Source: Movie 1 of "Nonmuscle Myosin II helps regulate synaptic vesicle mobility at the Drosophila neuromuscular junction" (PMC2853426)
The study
The authors use fluorescence recovery after photobleaching (FRAP) in dissected third-instar Drosophila larvae to measure synaptic vesicle mobility inside nerve terminal boutons, and test how a myosin light chain kinase inhibitor (ML-9) or altered Nonmuscle Myosin II levels affect it.

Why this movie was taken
It is the control example for both the drug and the genetic experiments (elavC155Gal4; UAS-sytGFP; whether in saline alone or saline + DMSO is not stated). It shows a type I bouton on muscle 7/6, unstimulated, in HL3 with no added calcium. Green is synaptotagmin-GFP, expressed in neurons to mark synaptic vesicles. Single confocal view, 60 images over two minutes, about 2 s apart. Four baseline scans are taken; just before the fifth, a small rectangle (24 × 30 pixels of the original image) is bleached at high laser power. No printed clock or scale bar.

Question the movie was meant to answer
How does the fluorescence in the bleached area, and in the rest of the bouton, behave over the two minutes, and on what time scale?

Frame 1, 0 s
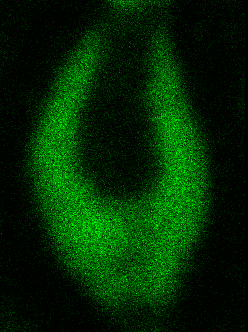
This type I bouton is a swelling of a motor axon on the larval body-wall muscle, packed with glutamate-filled synaptic vesicles. The motor neuron's synaptotagmin-GFP rides in the vesicle membranes, so its signal reports vesicle density; single vesicles, about 40 nm across, are too small to resolve, and a minor share of the protein may sit in the plasma membrane. The vesicles form a thick horseshoe around the bouton's edge, broadest at one end, while the core is nearly empty. In other work on these boutons, vesicles line the cortex near the release sites, and mitochondria and cytoskeleton occupy the middle, which probably explains the dark core here; it is not the bleached area. The horseshoe thins and opens toward a further patch of labelled terminal, probably a neighbouring bouton or the connecting axon.

The bouton is at rest: with no added calcium and no stimulation, evoked fusion and recycling should be minimal. This is a baseline scan, with the vesicle band unbroken. Bleaching will permanently silence GFP on vesicles in one small region, so any recovery there should mainly reflect unbleached vesicles moving in. Its rate and extent will show how freely resting vesicles move or how firmly they are held, probably by actin, synapsin-like tethers or myosin-dependent transport.

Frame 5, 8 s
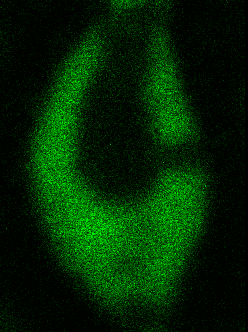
The vesicles themselves have not left: the laser has silenced synaptotagmin-GFP on those in one stretch of the cortical band, leaving a dark gap across nearly its full thickness. During the four baseline scans the band kept its shape and brightness, so the resting pool was in steady state with little bleaching from imaging. The band outside the gap still looks about as bright as before.

Because the core holds few labelled vesicles, replacements must come mostly along the band, from the large pool at the broad end and the smaller one in the thinning arm, or from above and below the focal plane. The gap's borders are still fairly distinct in this first post-bleach scan. A vesicle diffusing freely in water would probably cross such a gap within about a second, so crowding or tethering probably slows these. The faint signal left inside could be incompletely bleached GFP, out-of-focus vesicles or early arrivals; one scan cannot separate them.

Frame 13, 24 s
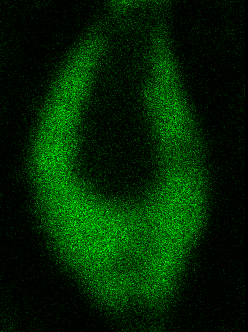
Resting vesicles are exchanging along the cortical band: unbleached ones move into the silenced stretch while bleached ones presumably mix outward. The gap, at about 28% of its starting signal at 8 s, reaches 38% by 10 s, its borders blur through 14-18 s, and by 24 s it stands at about 55%. The band looks continuous again, but the struck stretch still holds little more than half its original signal. The vesicles have therefore regained over a third of what the laser removed within 16 s, fastest at first, with no evoked release to drive it.

The band just beyond both borders loses signal as the gap fills, from about 92% to 86-88% of baseline, while the opposite arm stays near 95%. That favours mixing with neighbours over GFP recovering in place. The core stays dark, so it does not gain a visible labelled pool, and exchange probably runs mainly within the band, perhaps also from other depths.

Filling over seconds fits vesicles that are mobile but hindered, probably by crowding and transient tethers. No discrete packets or one-way stream can be seen, but this cannot separate passive diffusion from many small myosin-dependent movements.

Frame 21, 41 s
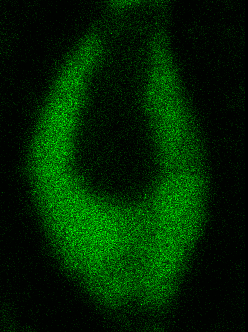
The vesicles are still refilling the gap, but more slowly: the bleached stretch rises from about 55% of its starting signal at 24 s to 63% at 41 s, less than a third of the gain seen in the previous 16 s. At 24 s a clear dip still separated the arm's brighter outer part from the broad end. By 35-41 s that dip is shallower, and the struck stretch carries about three quarters of its neighbours' signal, compared with under two thirds before.

Part of this evening-out comes from the neighbours dimming. The band on the tip side of the gap falls from about 88% to 82% of baseline, more than the opposite arm, which only slips from 95% to 93%. That fits bleached vesicles spreading into this small dead-end pool, so some of the remaining deficit is probably dilution rather than vesicles held immobile; these frames cannot separate the two.

The core stays dark, so resting vesicles mix locally without leaving the cortical band. Inside the broad end, a dimmer patch persists with soft, slightly changing borders. It may mark an organelle or a sparser vesicle zone, but its changes barely exceed the scan-to-scan noise.

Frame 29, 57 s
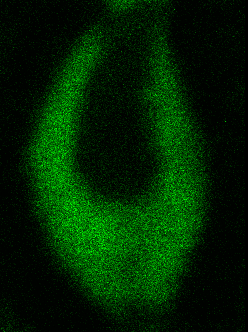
The bleached stretch stops brightening, yet vesicles are still mixing across its borders. Its signal stays at about 63% of baseline from 41 to 57 s, while the band on either side falls from about 84% to 77%, faster than the opposite arm (93% to 90%). The step where the bleached arm meets the broad end therefore softens into a shallow gradient mainly because the neighbours dim, as expected if bleached vesicles spread into them.

The contrast that remains is substantial: relative to the opposite arm, the struck stretch is still about 30% below its starting level, and the deficit is deepest there rather than at the arm's thin tip. Diffusion time grows roughly with distance squared, so vesicles that half-refill a short gap in 10-15 s would probably need minutes to even out around the whole horseshoe. The lasting difference therefore need not mean an immobile fraction, though tethered vesicles could contribute.

The whole bouton is also fading slowly, probably from repeated scanning. Its outline and dark core hold steady, so the resting bouton keeps its architecture while individual vesicles change places. The dimmer patch in the broad end persists with blurred, fluctuating edges, which favours a local sparse zone over random noise, but its cause remains unknown.

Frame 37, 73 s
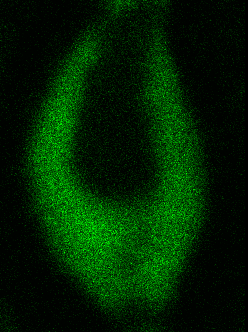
The struck stretch holds a level signal, about 62-63% of baseline, while the vesicle band around it keeps fading toward it. The flanks slip from about 77% to 73% and the opposite arm from 90% to 87% over these 16 s. A flat signal inside a slowly fading bouton hides a balance, since scanning probably removes GFP while vesicles continue to bring some in. Vesicles along the bleached arm now grade into the broad end without a visible step, and the struck stretch carries about 85% of its neighbours' signal when each is compared with its own baseline.

The bleached arm remains clearly dimmer than its opposite. Since the deficit is now shared by the flanks, bleached vesicles have probably spread through the arm and diluted its pool. Very slow mixing around the horseshoe or a tethered fraction could add to it; a stretch this short cannot tell them apart.

In the broad end, the sparse zone stays in place beside a persistently denser vesicle cluster, with no lasting gain or loss of contrast. A local obstacle, perhaps a mitochondrion, could keep vesicles sparse there. Vesicles can therefore be mobile while their density stays uneven, as crowding or reversible binding would allow.

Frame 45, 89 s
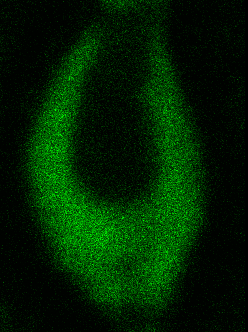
The vesicle pool changes little over these 16 s. The struck stretch stays near 62-64% of its starting signal, and the flanks and opposite arm fade by only a point or two. Measured against its neighbours it rises from about 85% to 89%, barely above the scan-to-scan flicker, so any remaining exchange is slow or involves little contrast. More than a minute after vesicles began refilling the gap, they still keep to the cortical band and the core stays dark. Mobility within the band therefore does not lead to a visible spread through the bouton, probably because organelles, cytoskeleton or vesicle tethers confine the pool.

The sparse zone in the broad end also stays put, with its border a little clearer in some scans (81-83 s) and softer in others (75 and 87 s), differences close to the noise. Its persistence suits a local obstacle or lower vesicle density. The unbleached opposite arm has by now lost about 15% of its starting signal, probably mostly to repeated scanning. A loss of that size can hide slow recovery in the bleached stretch, so its level signal does not prove an immobile fraction.

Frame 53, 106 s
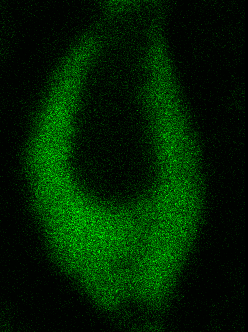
The struck stretch keeps a level signal, about 63% of baseline, and the band on its tip side has now faded to match it (70% to 64%), while the side toward the broad end stays higher, at about 74%. The deficit thus no longer marks the bleached rectangle; it is spread through the outer half of the arm. That is what mobile vesicles mixing in a dead-end pool would produce, and it leaves little sign of a locally held bleached fraction. The arm as a whole remains clearly dimmer than its opposite.

Both arm tips are fainter, at about 72-74% of baseline compared with about 84% in the middle of the opposite arm. This is a gradual loss built up over the past minute, in the bleached and unbleached arms alike, so it is probably GFP fading plus a slight tilt or focus change rather than an effect of the bleach; some shift of vesicles out of the tips cannot be excluded.

Within the broad end, vesicle density remains uneven. The denser cluster stands out slightly more from the sparse zone at 89-92 s than at 100-106 s, a difference of under a tenth, while the sparse zone persists. Vesicles shifting around a local obstacle, such as a mitochondrion, could do this, as could slight organelle or focus movement. A single optical plane cannot tell these apart, and none requires vesicle fusion or release.

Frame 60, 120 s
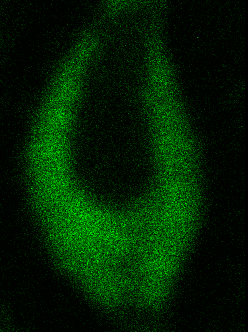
The struck stretch ends the movie at about 61% of its starting signal, close to the band on its tip side (64%) and below the side toward the broad end (71%). The unbleached opposite arm and the broad end finish at about 82-85%, so the bouton has lost signal everywhere, probably mostly to repeated scanning. The arm tips, near 72-73%, have stopped falling noticeably since 106 s but do not regain what they lost. The broad end keeps its dense cluster beside the sparse zone, whose outline still varies between scans.

Over the two minutes, measured against the opposite arm, vesicles bring the gap from about 29% to 75% of baseline, two thirds of the lost signal. Half of that rise comes within about 10 s of the bleach and most by 41 s, with a faint rise continuing after a minute. Meanwhile both flanks lose more than the opposite arm, so the deficit spreads along the arm instead of staying where the laser struck. Most resting vesicles here are therefore mobile but confined to the cortex, and much of the missing final brightness is bleached vesicles sharing a limited pool. Whether myosin helps move them cannot be read from this control alone; slower or less complete refilling with ML-9 or altered myosin levels would support that.

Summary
This bouton stores synaptic vesicles in a cortical horseshoe around a core with few labelled vesicles. Synaptotagmin-GFP, carried in vesicle membranes, reports their density. Without stimulation or added calcium, the pool held steady through the baseline scans. At about 8 s, bleaching silenced the GFP across one arm of the band, cutting its signal to about 28% of baseline without removing the vesicles themselves.

Unbleached vesicles then apparently mixed in from the adjoining band, and perhaps from other depths. The gap's borders blurred at 14-18 s; its signal reached about 55% by 24 s and 63% by 41 s, then stayed level. Meanwhile the band on both sides of it dimmed more than the opposite arm, so that by about 106 s the tip side matched the struck stretch. The deficit thus spread along the arm. The whole bouton also faded slowly, and the core stayed dark.

Most resting vesicles therefore seem mobile but confined to the cortex, probably by crowding, organelles or reversible tethers; other work also finds mobile vesicles in these boutons at rest (PMC4111356). The movie cannot separate hindered diffusion from small myosin-dependent movements.

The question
Measured against the opposite arm, the bleached area recovers from about 29% to 75% of baseline, regaining two thirds of the lost signal. Half of this rise takes about 10 s; some 60% is reached by 24 s and 80% by 41 s, and a faint rise continues to the end. Uncorrected, the signal levels off near 63% from about 41 s because scanning loss offsets further gain.

The rest of the bouton keeps its shape. By 120 s the opposite arm and broad end have slipped to about 82-85% of baseline, the bleached area's flanks to 64-71%, and both arm tips to about 72%. The extra loss in the flanks fits exchange with bleached vesicles. In the study's ML-9 example the gap barely changes over two minutes, which argues against GFP simply recovering in place here.

The movie answers well for this one bouton's time course, but only partly for the mobile fraction: the arm is a small pool, and dilution and uneven fading lower the final level.

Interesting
1. The core stays dark for two minutes although vesicles move along the band. Mitochondria, cytoskeleton or cortical tethers may exclude them. The observation is firm in this plane; the cause is a guess. Mitochondrial and actin markers, z-stacks and actin disruption could test it.

2. The deficit starts in the bleached rectangle and ends shared along the arm, about a quarter below the opposite arm at the struck stretch. Bleached vesicles diluting a dead-end pool explain this best; slow mixing around the horseshoe or a tethered fraction could add to it. I am fairly sure of the spread, less of how much label came from other depths. Bleaching the broad end or the opposite arm, longer recordings and diffusion modelled in the real bouton shape would help.

3. A sparse zone persists in the broad end beside a denser cluster almost twice as bright, from baseline to the last scan. It may mark an organelle or locally weaker vesicle binding. I am fairly sure it persists and unsure of its identity. Two-colour imaging with a mitochondrial marker, or electron microscopy of the same bouton, could identify it.

